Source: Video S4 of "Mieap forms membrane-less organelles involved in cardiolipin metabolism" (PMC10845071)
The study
Mieap is a p53-inducible protein linked to mitochondrial quality control and previously reported to form vacuole-like structures in cells. The authors express fluorescent Mieap in cultured human cells and test which mitochondrial molecules are found with it.

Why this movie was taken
It is part of a live confocal screen of mitochondrial proteins and dyes. A549 lung cancer cells were infected with adenoviruses carrying untagged Mieap and TagRFP-T-Mieap, then treated with 200 nM NAO (10-N-nonyl acridine orange), a dye that targets cardiolipin, a phospholipid specific to mitochondria. Four panels: DIC (top left), TagRFP-T-Mieap (red, top right), NAO (green, bottom left), merge (bottom right). The file contains a focus series (label Z, in µm) and a time-lapse (label T, reaching 4 min 30 s in the last frame); whether both show the same cell is not stated. Frame interval not stated. Scale bar 10 µm.

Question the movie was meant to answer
Where is the NAO signal relative to the Mieap signal, through the depth of the cell and over time?

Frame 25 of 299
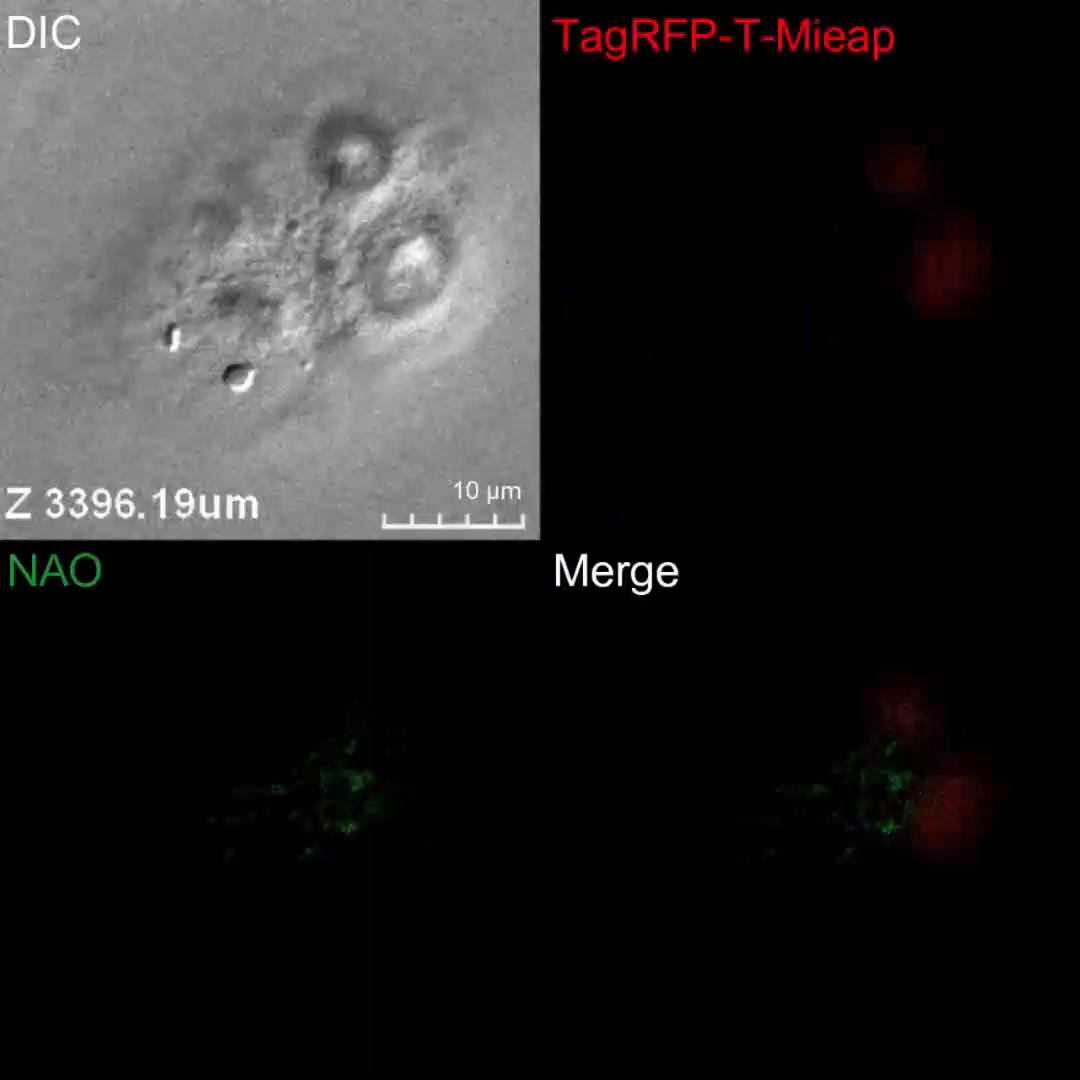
The system is a living A549 lung cancer cell made to overproduce Mieap, a protein normally induced by p53 and linked to mitochondrial quality control. In mitochondria generally, cardiolipin sits mostly in the inner membrane, where it supports respiratory complexes and cristae. NAO should therefore mark mitochondrial membranes, although its uptake can also depend on membrane potential and it can bind other anionic lipids such as phosphatidylglycerol (PMC9961436), so its signal is not a pure measure of cardiolipin. The experiment asks whether this lipid signal stays with ordinary mitochondria or also appears with the Mieap structures.

The cell has already built two large, rounded Mieap bodies, one about 6 µm across and one oval, about 9 by 7 µm. Each TagRFP-T-Mieap patch matches a round body in DIC, so Mieap is concentrated in discrete compartments rather than spread through the cytoplasm. Both patches are dim and hazy, probably because this focal plane only grazes them. NAO labels small puncta and short fragments in the granular cytoplasm beside the larger body, most likely mitochondria. It is not clearly detectable in either body at this depth. The small, sharply refractile spheres on the opposite side of the cell lack clear Mieap or NAO signal and may be lipid droplets or vesicles.

This is one plane of the focus series, so changes between Z planes will reveal depth, not behaviour over time. Deeper sections must show whether the bodies' interiors carry NAO.

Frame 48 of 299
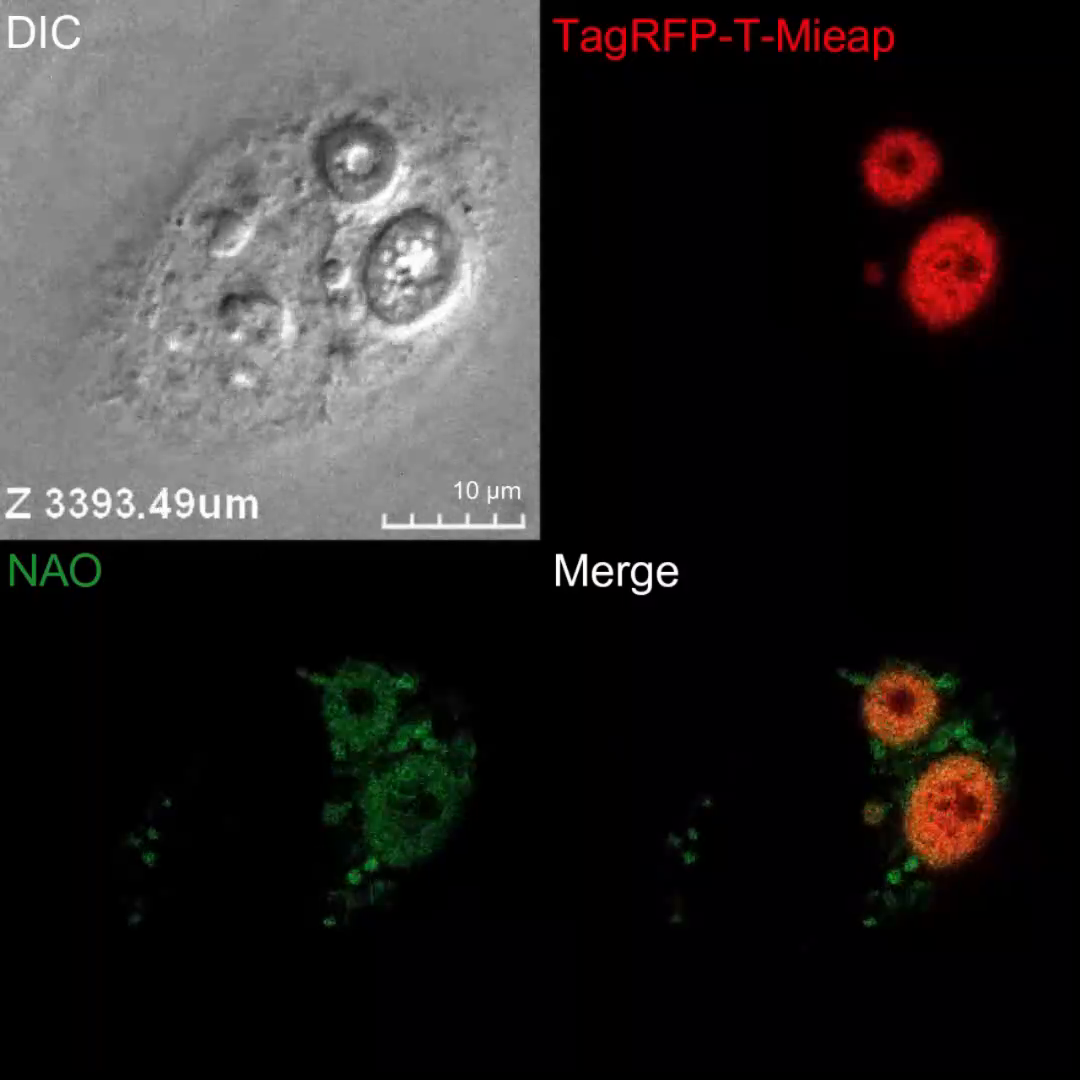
The Mieap bodies are filled compartments that contain NAO signal as well as Mieap, which suggests that cardiolipin lies inside them. In this section 2.7 µm from the last, both bodies show Mieap and weaker, diffuse NAO across their interiors, so the brightening reflects depth rather than recruitment. The earlier absence of NAO was a grazing-plane effect.

Both signals avoid the same internal pockets: one in the smaller body and several in the larger, roughly where DIC shows refractile inclusions. Mieap and lipid therefore probably share one dense phase surrounding a different material. A small body nearby also carries both signals.

Brighter NAO puncta crowd around the bodies without detectable Mieap; these are probably mitochondria, either rounded or cut across their length. Their lack of Mieap signal argues against NAO leaking strongly into the Mieap channel, but nonspecific dye uptake or bleed-through of TagRFP into the NAO channel remains possible. The broad region lacking both signals is probably the nucleus, with its DIC bodies likely nucleoli.

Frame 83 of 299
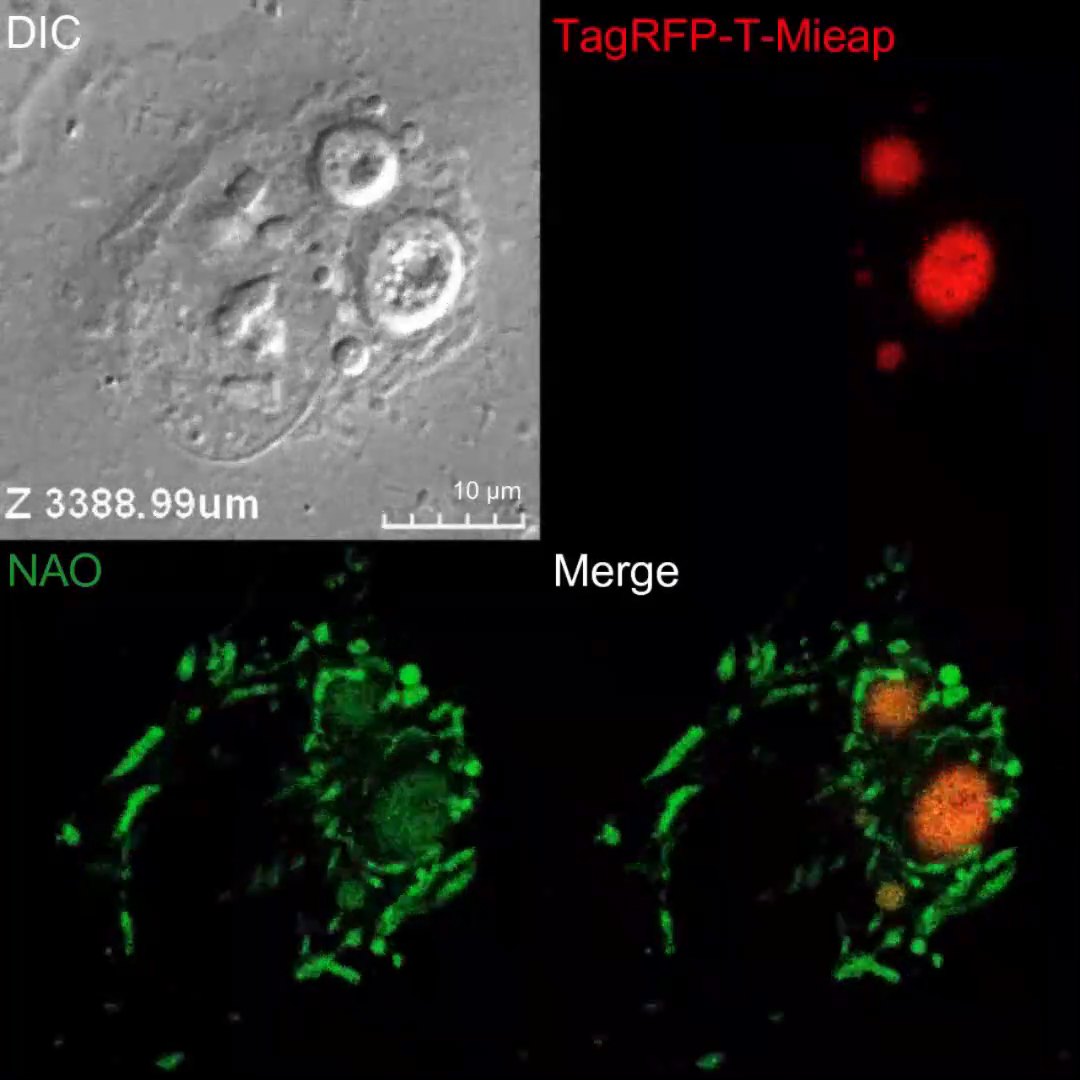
The Mieap bodies are roughly spherical compartments that coexist with an intact-looking mitochondrial population, and NAO stays with Mieap in every plane where the bodies are well in focus. Over this 4.5 µm of focus the two large bodies show their widest, sharpest profiles and then shrink and blur toward their lower caps, with both signals following the same outline. The shared dark pockets enlarge near mid-height and then close, so the dense phase encloses them. Rounded bodies with internal droplet-like pockets would fit a fluid condensate, but shape alone cannot prove this or rule out a bounding membrane.

Toward the base, mitochondria appear as bright NAO-labelled rods and threads around the nucleus and against the bodies, still without detectable Mieap. NAO is weaker in the bodies than in mitochondria, perhaps because cardiolipin is less concentrated there or binds the dye differently. Small bodies about 1–2 µm across carry both signals too, so colocalization does not depend on large size.

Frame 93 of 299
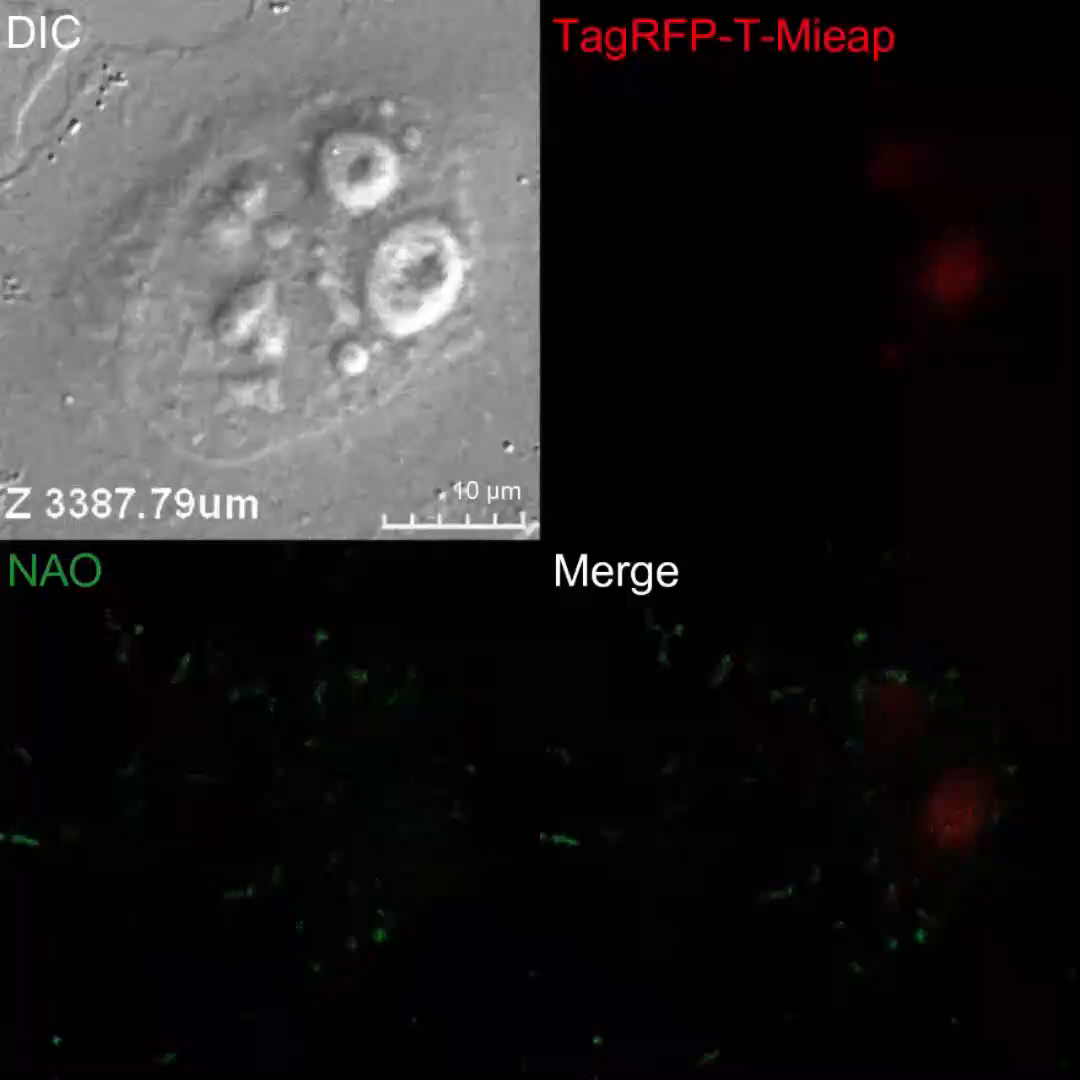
The focus has reached the lowest layer of the cell's cytoplasm, so the fading shows where its structures end, not a loss of Mieap or lipid. Over 1.2 µm the Mieap bodies dwindle to blurred glows, probably out-of-focus light from the dense phase above, while DIC brings debris on the surface beside the cell into view.

On the way down, short mitochondria and a thin NAO-labelled thread extend into the area that lacked signal higher up. This fits a nucleus with a thin layer of mitochondria-containing cytoplasm beneath it. Some mitochondria are still sharp here beside the blurred bodies, so these organelles probably reach closer to the substrate than the bodies do.

NAO becomes undetectable in the bodies before Mieap does. Because it was already the weaker signal there, this probably reflects detection limits rather than a Mieap-only base. The outermost caps of the bodies remain unresolved.

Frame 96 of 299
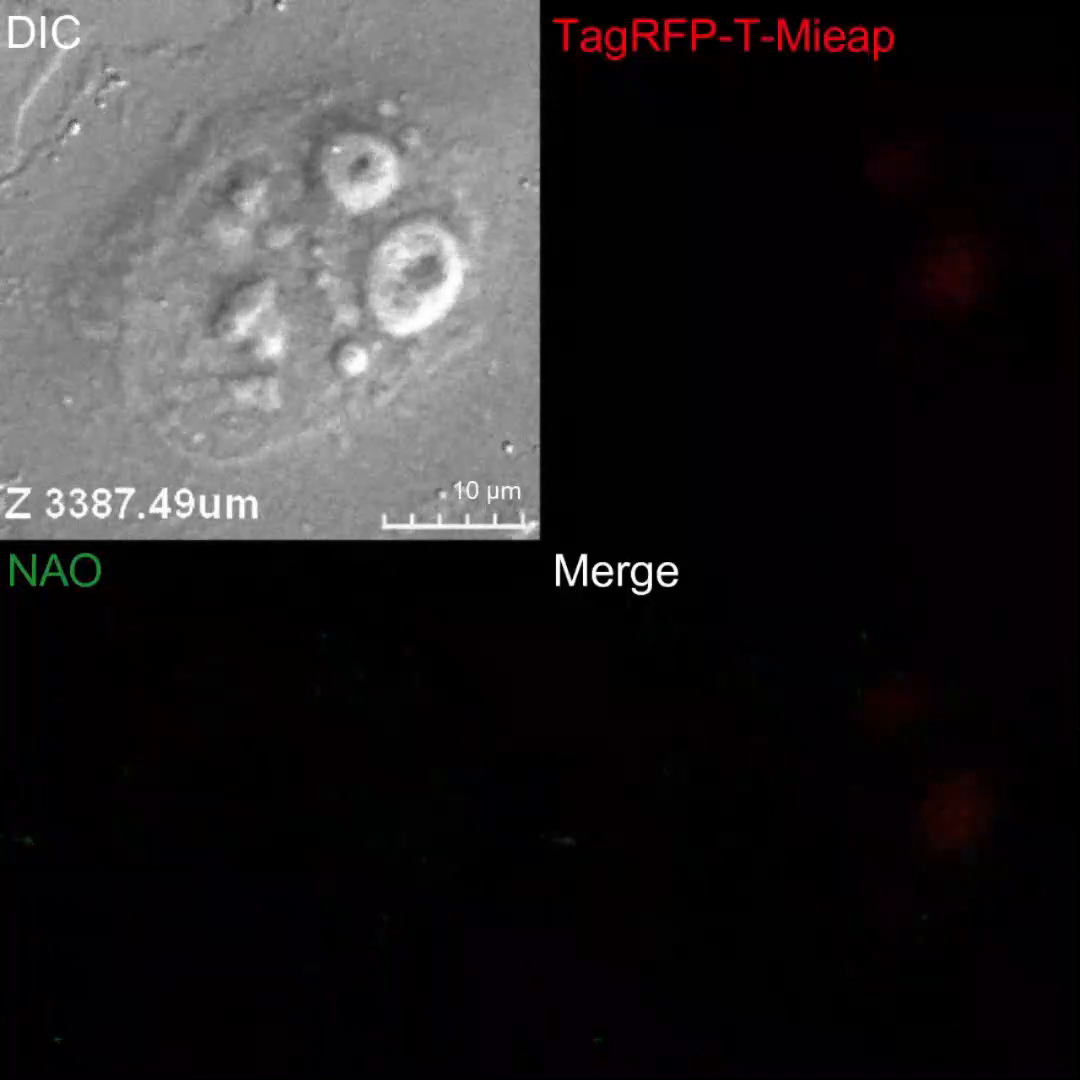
The focal plane has now dropped below almost all of the cell's mitochondria, so the loss of NAO marks the lower edge of the cytoplasm, not a loss of cardiolipin or membrane potential. One 0.3 µm step takes most of the NAO-labelled rods and puncta from sharp to barely detectable, as expected if thin mitochondria, typically a few tenths of a micrometre across, lie in a shallow layer near the substrate. The few faint streaks left probably belong to the lowest mitochondria, including one beyond the nucleus.

The Mieap bodies dim but persist as hazes, consistent with stray light from much larger, Mieap-rich volumes above. DIC still outlines them, but its greater depth of focus means this does not place them here. With NAO nearly gone everywhere, this plane cannot test colocalization.

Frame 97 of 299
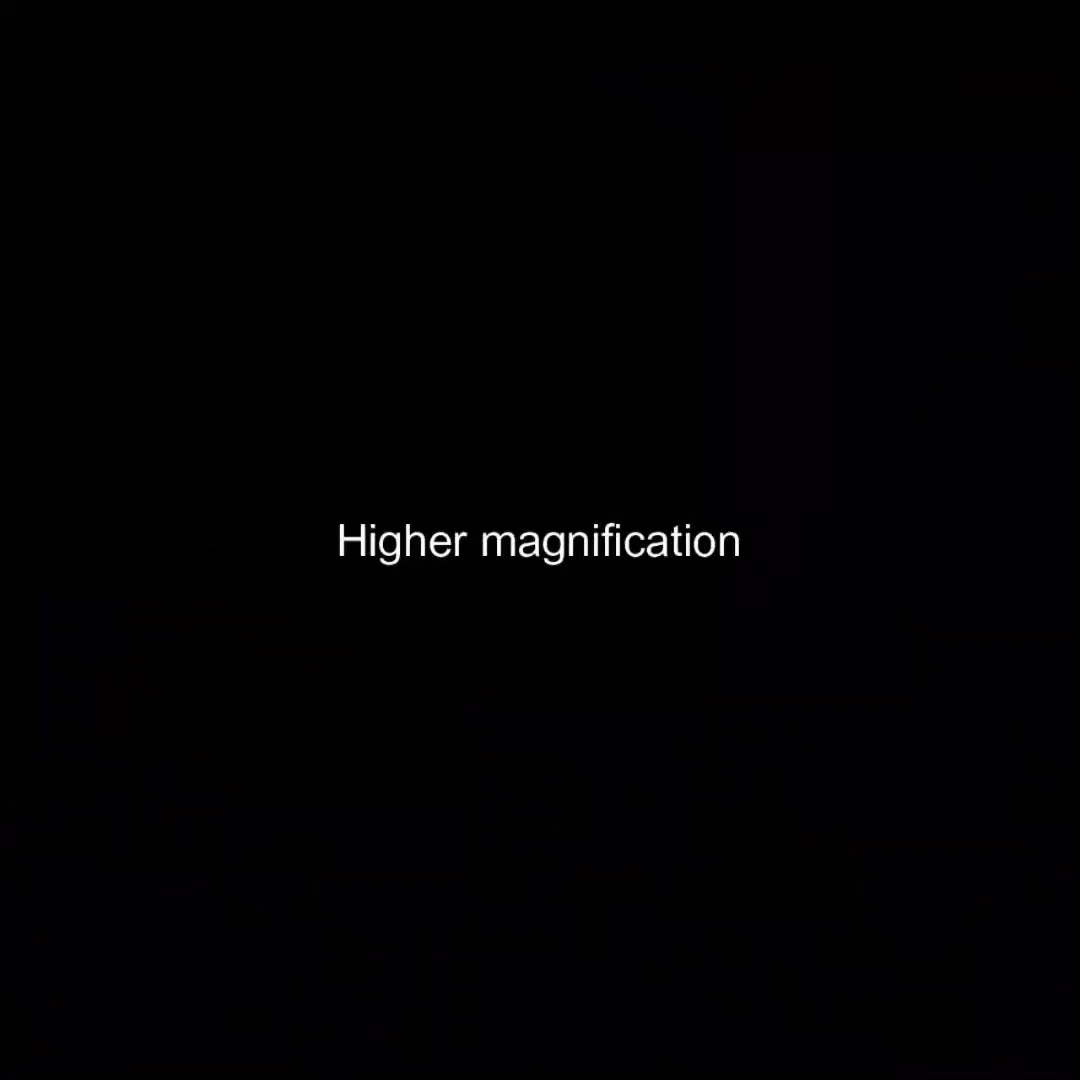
The cell shows nothing new here: a title card announces a higher-magnification view, so the loss of every signal is an editing break and says nothing about Mieap, cardiolipin or mitochondria.

The focus series so far supports Mieap bodies that contain NAO signal wherever they are well in focus, share internal pockets lacking both signals, and lie beside brighter mitochondria without detectable Mieap. It has not shown how the lipid signal got there, or whether it is cardiolipin rather than NAO bound to something else.

A closer view could show whether NAO is spread evenly through the Mieap-rich phase, as expected if lipid is dispersed within it, or sits in small fragments or a rim, as expected for engulfed mitochondria or a bounding membrane. Features below the resolution limit would stay unresolved, and whether the same cell follows remains to be seen.

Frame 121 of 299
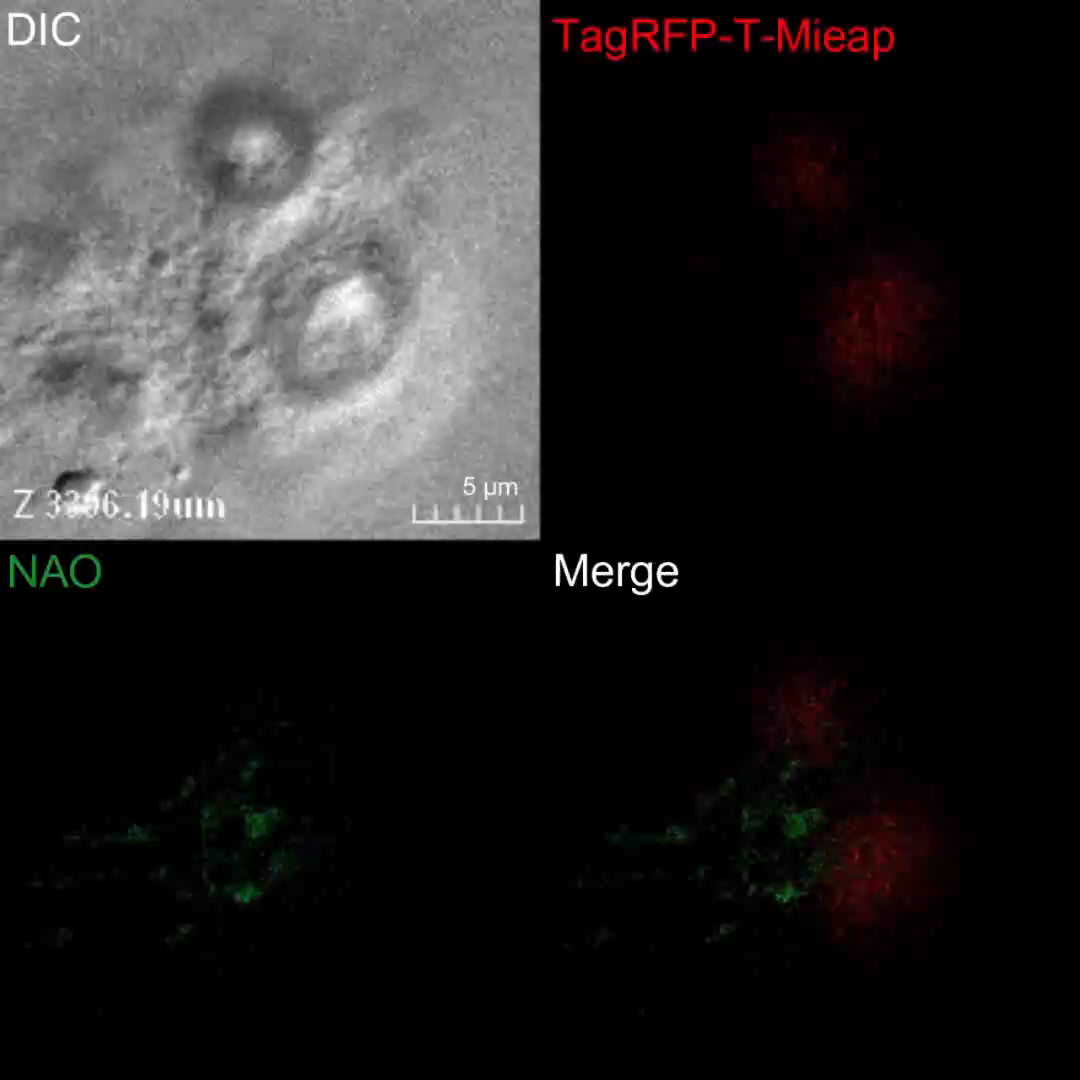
The cell's mitochondria lie beside the Mieap bodies without detectable Mieap, and at this depth the bodies again show no clear NAO. This is the first focus series shown again, enlarged about 1.5 times: it starts at the same Z, with the same bodies, cytoplasmic granules and mitochondrial fragments in the same places. It therefore gives a closer look at one cell, not a second sectioning or an independent replicate, and the missing NAO again reflects a plane grazing the bodies rather than loss of cardiolipin from them.

The enlargement shows how the neighbouring mitochondria are arranged: NAO-labelled clumps and short fragments form a broken ring, roughly 4 µm across, against the larger body, around an area with little of either signal. Mitochondria may be curving around a vesicle or other organelle there, but separate ones could produce the same pattern in one section. Fainter fragments extend into the cytoplasm away from the bodies, consistent with a wider mitochondrial population. Whether NAO inside the bodies is even, patchy or rim-like must await deeper planes.

